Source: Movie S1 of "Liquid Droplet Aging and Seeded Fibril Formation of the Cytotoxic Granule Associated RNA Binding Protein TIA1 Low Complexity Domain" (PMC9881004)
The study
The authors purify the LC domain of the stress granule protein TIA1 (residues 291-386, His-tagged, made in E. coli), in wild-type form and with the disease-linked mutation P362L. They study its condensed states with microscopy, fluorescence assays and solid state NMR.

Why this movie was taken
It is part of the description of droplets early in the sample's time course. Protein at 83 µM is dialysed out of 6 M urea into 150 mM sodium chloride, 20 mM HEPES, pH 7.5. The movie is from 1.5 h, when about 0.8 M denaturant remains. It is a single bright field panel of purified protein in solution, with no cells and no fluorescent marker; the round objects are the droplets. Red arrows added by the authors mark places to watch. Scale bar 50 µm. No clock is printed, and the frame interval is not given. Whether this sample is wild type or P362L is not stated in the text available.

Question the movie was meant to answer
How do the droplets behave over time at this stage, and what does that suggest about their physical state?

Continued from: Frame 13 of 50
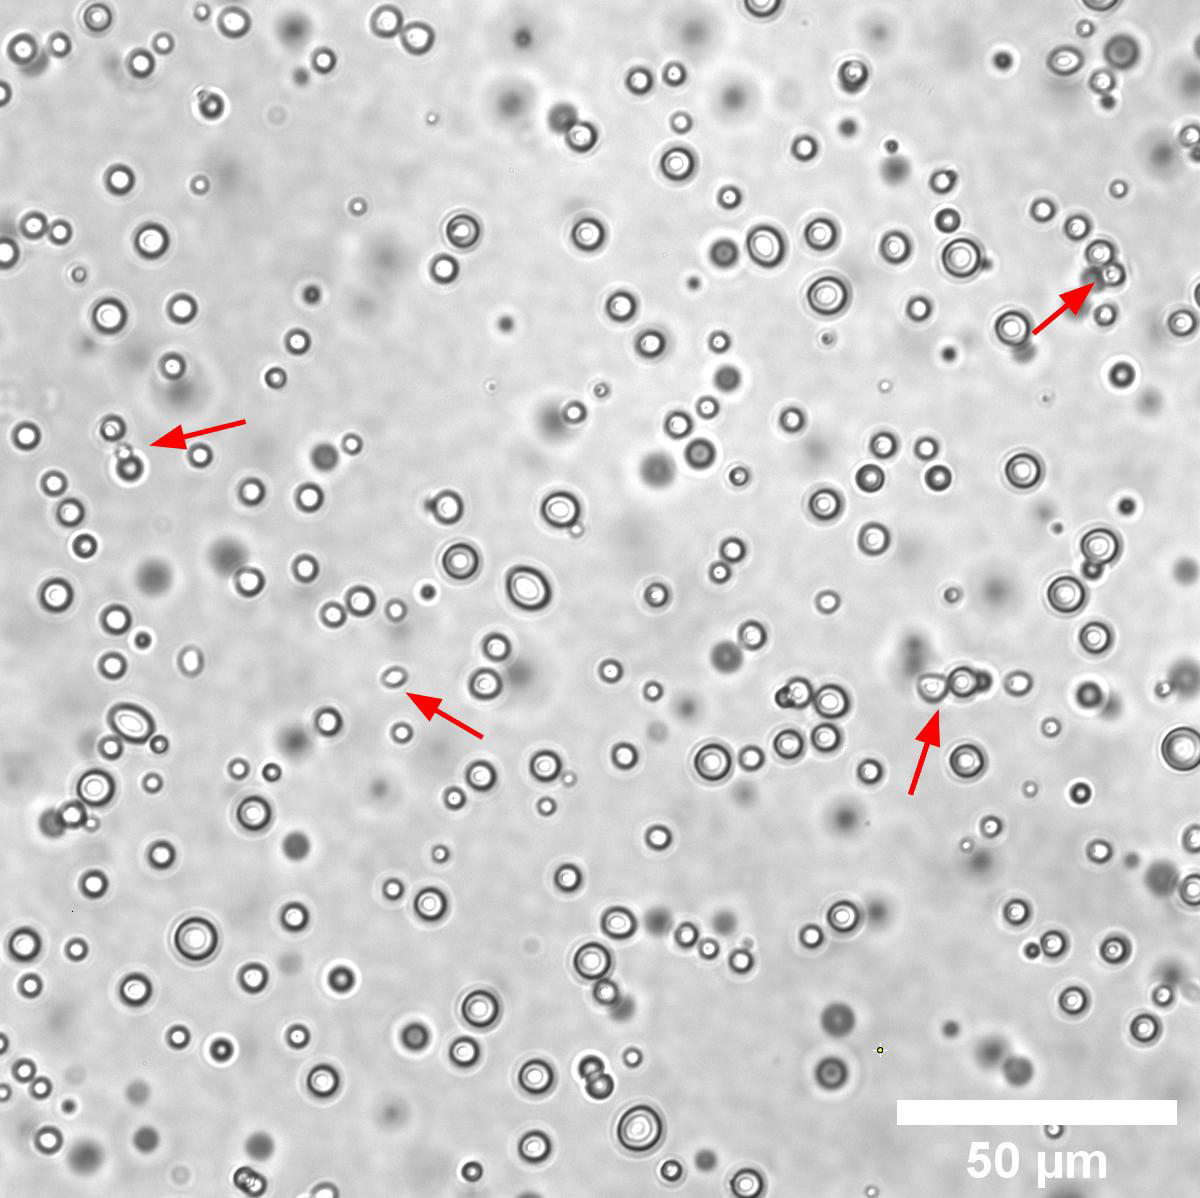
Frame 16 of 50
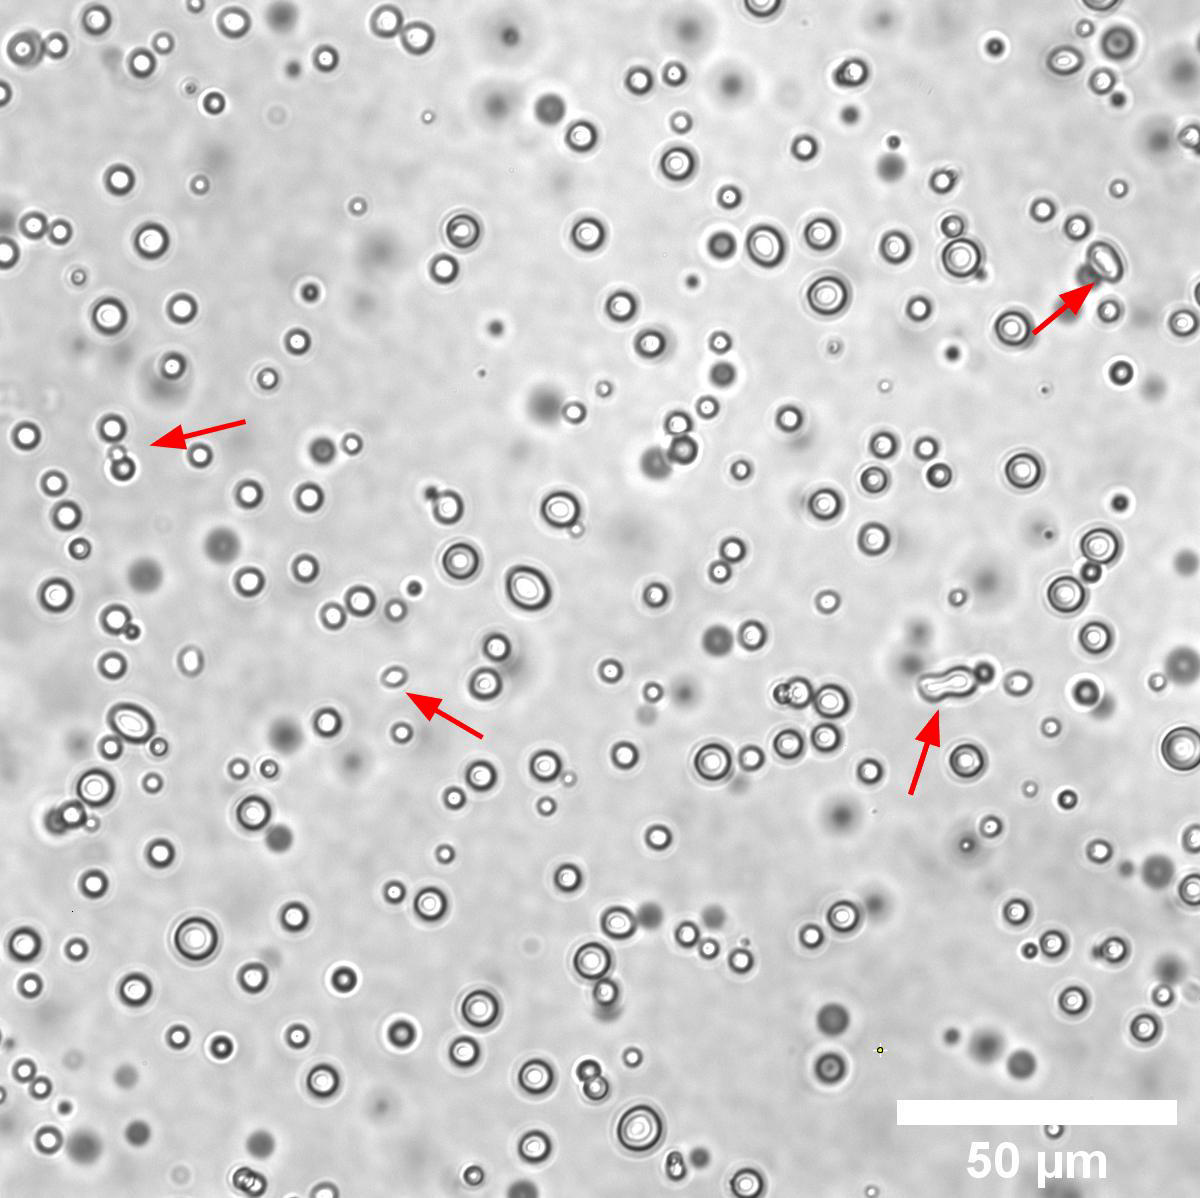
Two more marked pairs now coalesce, which shows that the condensed protein can still flow across a newly formed neck. The upper-right pair, two droplets of about 5 µm, already shares one outline with an open neck at frame 15 and is a smooth oval with no waist at 16. The lower-right pair joins one interval later: separate at 15, it is a dumbbell with a broad neck at 16, while the darker droplet at its end keeps its own outline. Both waited much longer beside each other than they took to join, which again points to contact as the slow step.

The left trio has probably fused in part too. The darker small droplet that slid under the largest is no longer visible by frame 15, and the largest is now round and about 6% wider, roughly a fifth more volume, as uptake of that partner would give. The loose member and the newcomer remain distinct.

The tiny fused pair remains oval, although its small size should make it relax fastest. Adhesion to the chamber floor probably holds its footprint. The near-round object near the lower edge lengthens again, so it may never have fused.

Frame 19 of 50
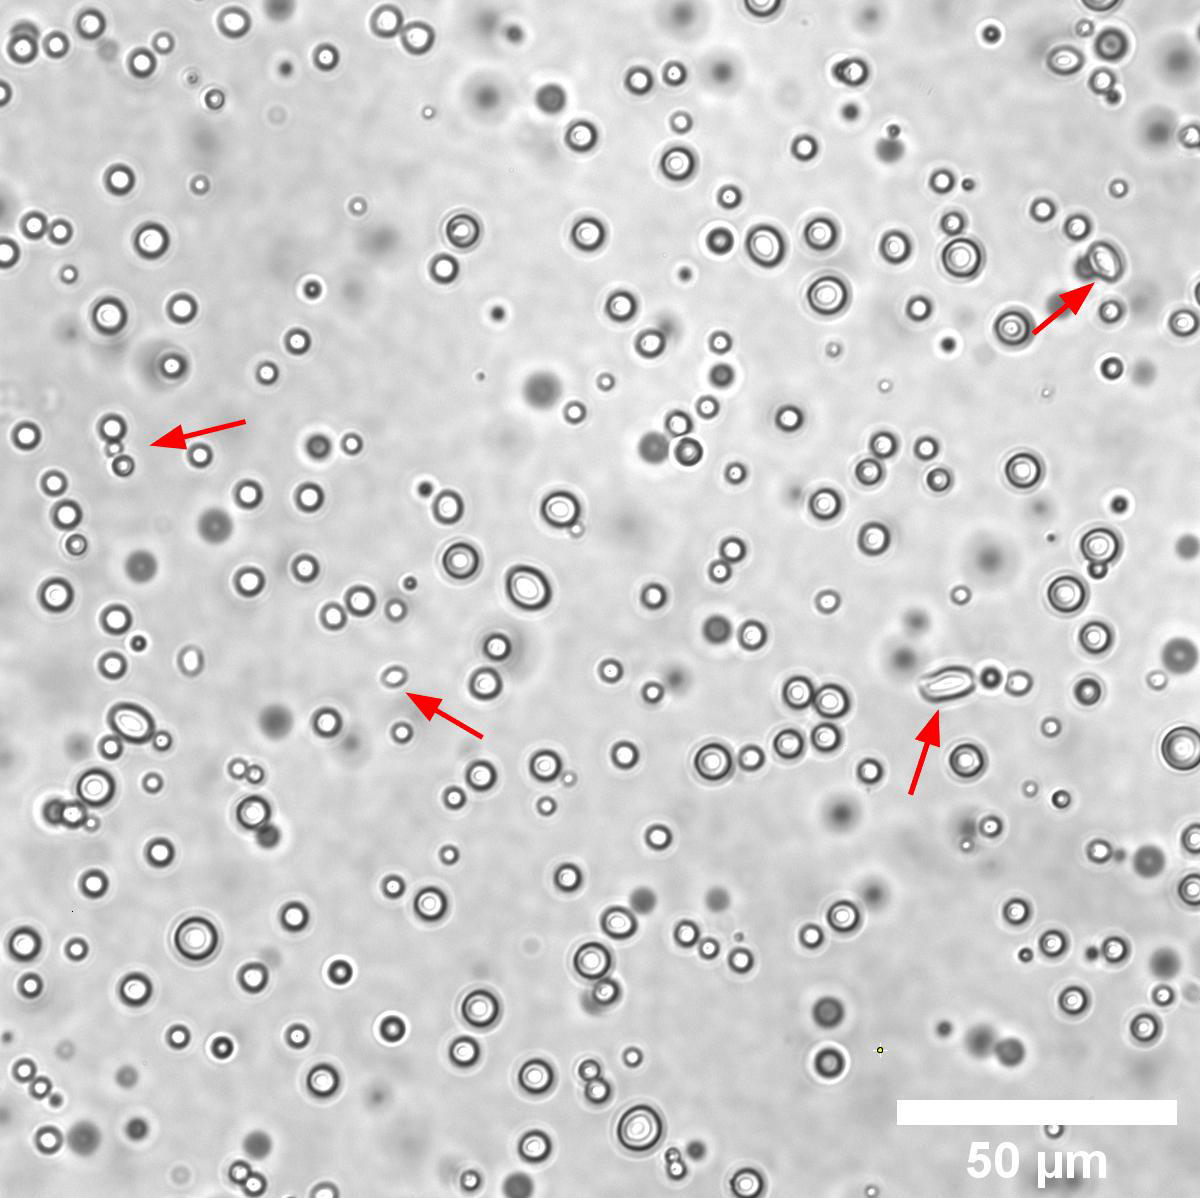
The lower-right marked pair completes neck filling. The dumbbell's waist widens from about 3.8 to 5 µm over frames 16 to 19, leaving a smooth oval about 10 µm long. The sharply curved neck is where surface tension drives flow most strongly, so it fills first. The body hardly shortens meanwhile, which suggests that its ends are held by adhesion to the chamber floor, though slow late relaxation in viscous or stiffening protein remains possible. The darker droplet at its end separates, so it was not joined.

A nearby unmarked droplet probably shows a freer case: a small dark partner overlapping it at frame 16 is gone by frame 17, leaving one slightly larger, round droplet, although this merger was smaller and more unequal.

Near the lower edge, right of centre, the object that had looked round swings open into two touching droplets. Its earlier shortening was therefore a doublet turning end-on, not a fusion, and these two have moved as a unit without merging, so lasting contact does not guarantee coalescence.

The upper-right oval and tiny fused pair remain elongated. In the left group, the loose small droplet shifts against the largest while the newcomer comes into focus, perhaps by settling; all three stay distinct.

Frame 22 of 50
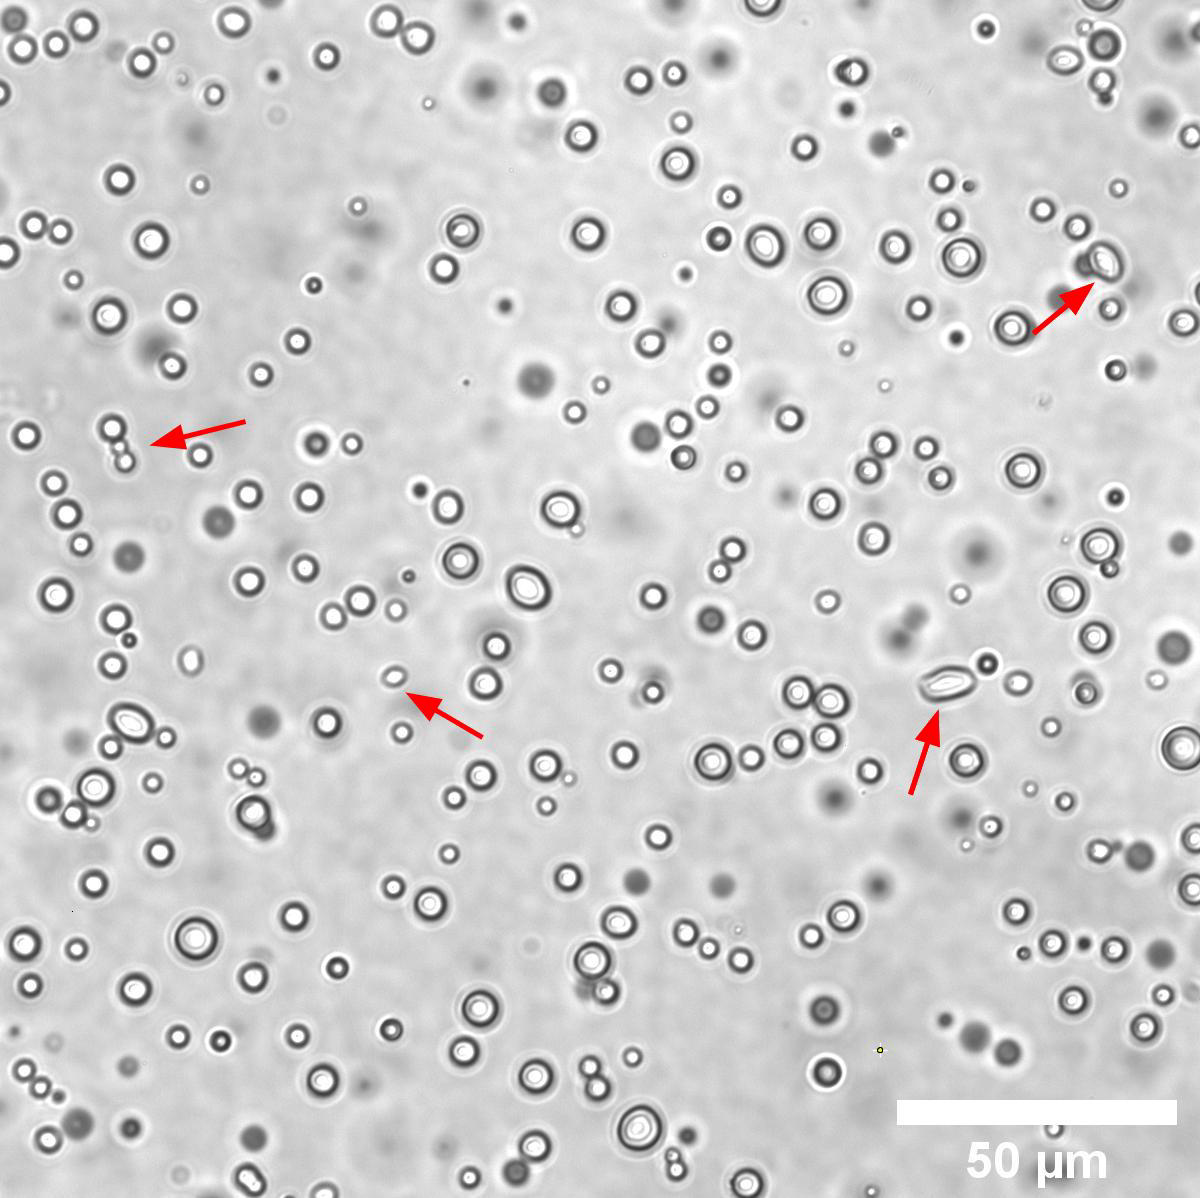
The condensed protein adds another fusion while its earlier products stay stuck in shape. At the bottom edge, toward the left, an unmarked pair of roughly 4 µm droplets that lay side by side through frame 20 shows an open neck at 21 and is one short, tilted oval by frame 22, so these interfaces still merge readily. Its length-to-width ratio falls from about 1.7 to 1.3 within those two intervals.

The lower-right marked oval has not measurably shortened since its neck filled, and the upper-right and tiny ovals are equally arrested. Fast neck filling followed by arrest is what a fluid with adhering ends would do; stiffening throughout the protein fits less well, because new fusions continue, although a slow final relaxation cannot be excluded. The dark droplet beside the lower-right oval drifts further away, so it is free while the oval is held in place.

In the left group, the small droplet stays against the largest while the newcomer closes in from the other side, so it now seems to touch both without clearly merging with either. The doublet near the lower edge, right of centre, likewise stays two droplets in contact.

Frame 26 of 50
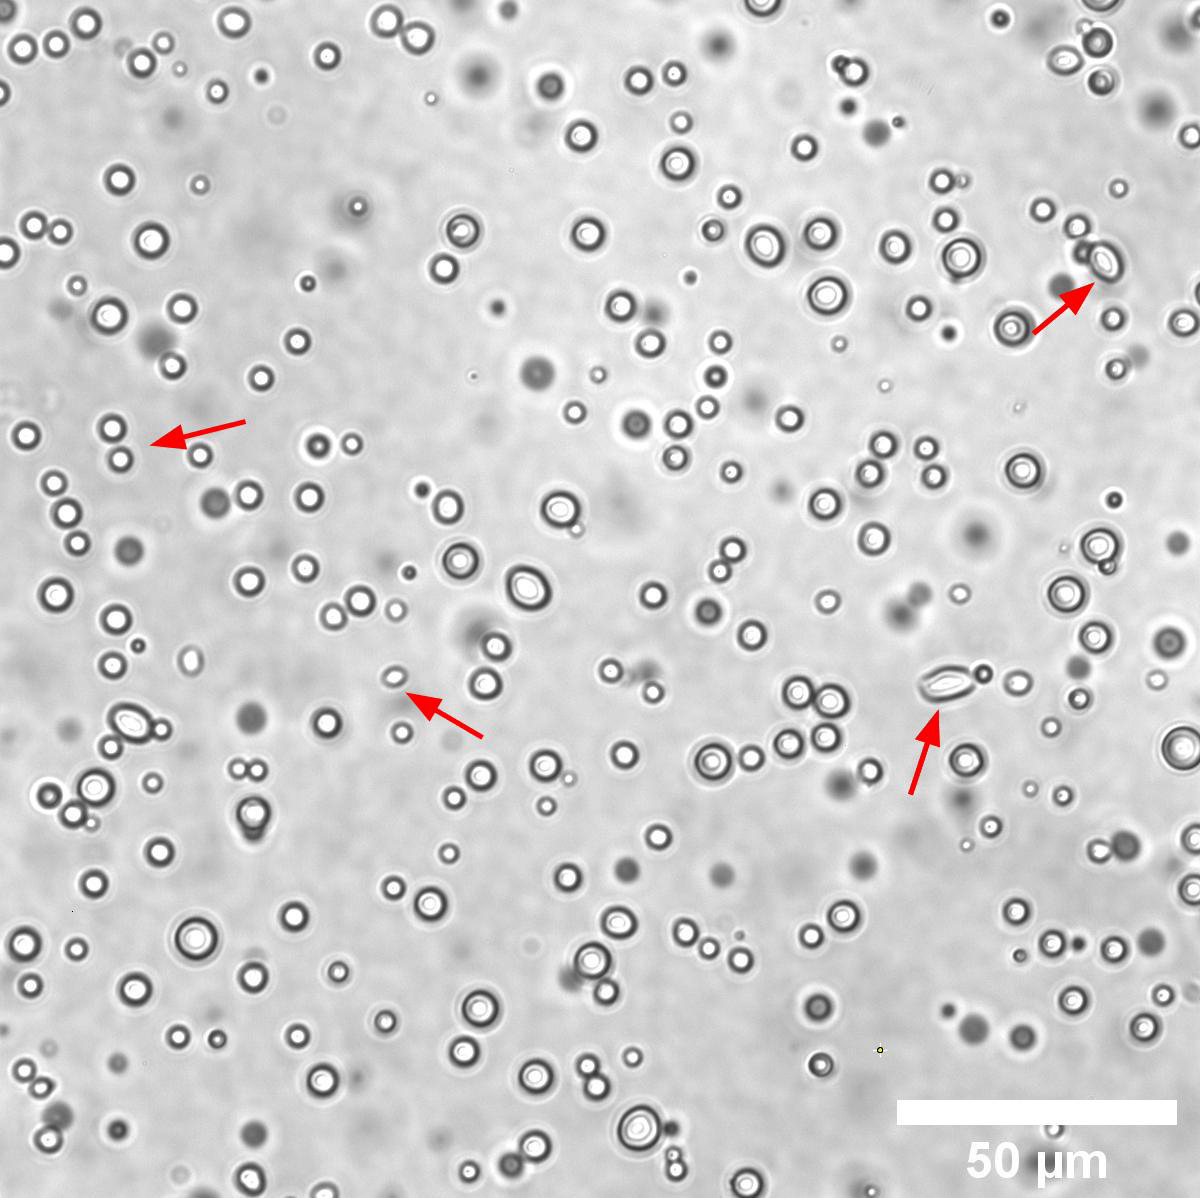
The loose member of the left marked trio finally fuses, not with the largest droplet it touches but with the newcomer on its other side. The two remain distinguishable through frame 24, form a short, pear-shaped oval at frame 25, and by frame 26 are a single round droplet about 4 µm across. All four marked groups have now produced a fusion, after very different waits, so chance contact and film rupture probably set the timing.

The rounding is the useful part. These partners had been moving, so they were probably not stuck to the floor, and their product relaxed within about one or two frame intervals. The similarly small fused pair near the middle is still oval, which strengthens the case for adhesion over general stiffening, although unequal partners also have less shape to recover. The bottom-edge fusion also becomes rounder while staying in place, its length-to-width ratio falling gradually from about 1.3 to 1.1, so attachment may slow rounding in some droplets and stop it in others.

The lower-right oval keeps its length; its dark neighbour drifts back against its end without merging, possibly at another depth.

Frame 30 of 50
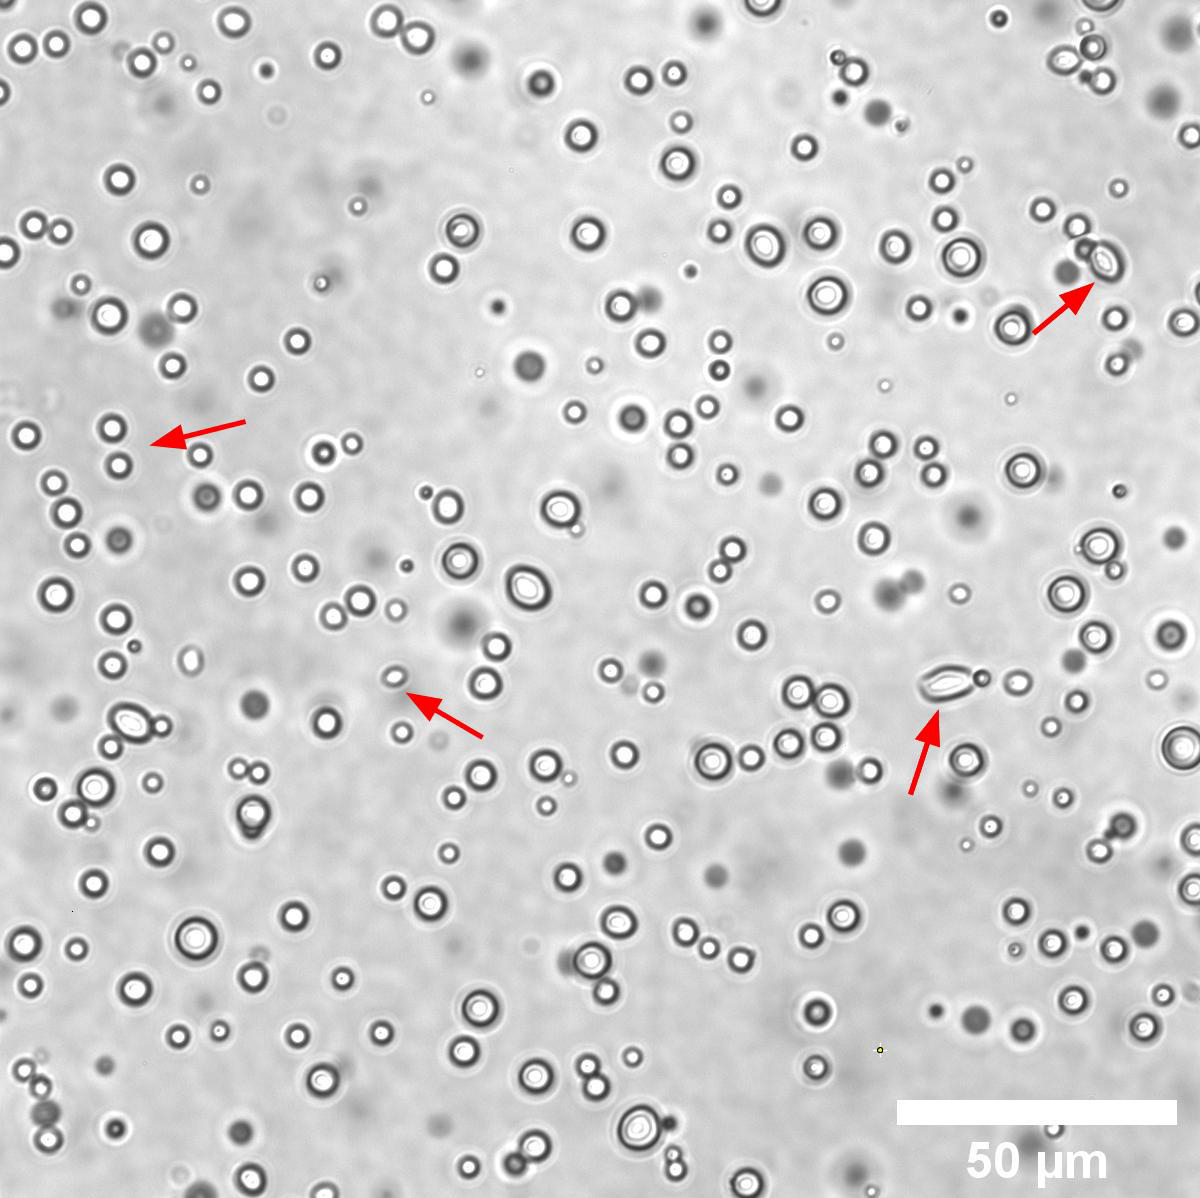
The condensed protein shows no clear new fusion over these four intervals; the change is mostly in which droplets lie close together. In the left trio, the product of the last merger moves slightly away from the largest droplet and a gap opens. This product is mobile, which supports the idea that it could round up because little held it to the floor.

Several suspended droplets that were dark and out of focus now show sharper outlines and bright centres, like their stationary neighbours. They are probably settling, as a phase denser than the solution would, bringing new partners into the layer where fusions have been seen. A small droplet also leaves its neighbour near the upper right corner, so closeness alone still does not mean contact.

The three marked ovals keep their shape and length, and the small droplet at the end of the lower-right one stays distinct. Their arrest fits adhesion, but without a new fusion here, gradual stiffening remains untested.

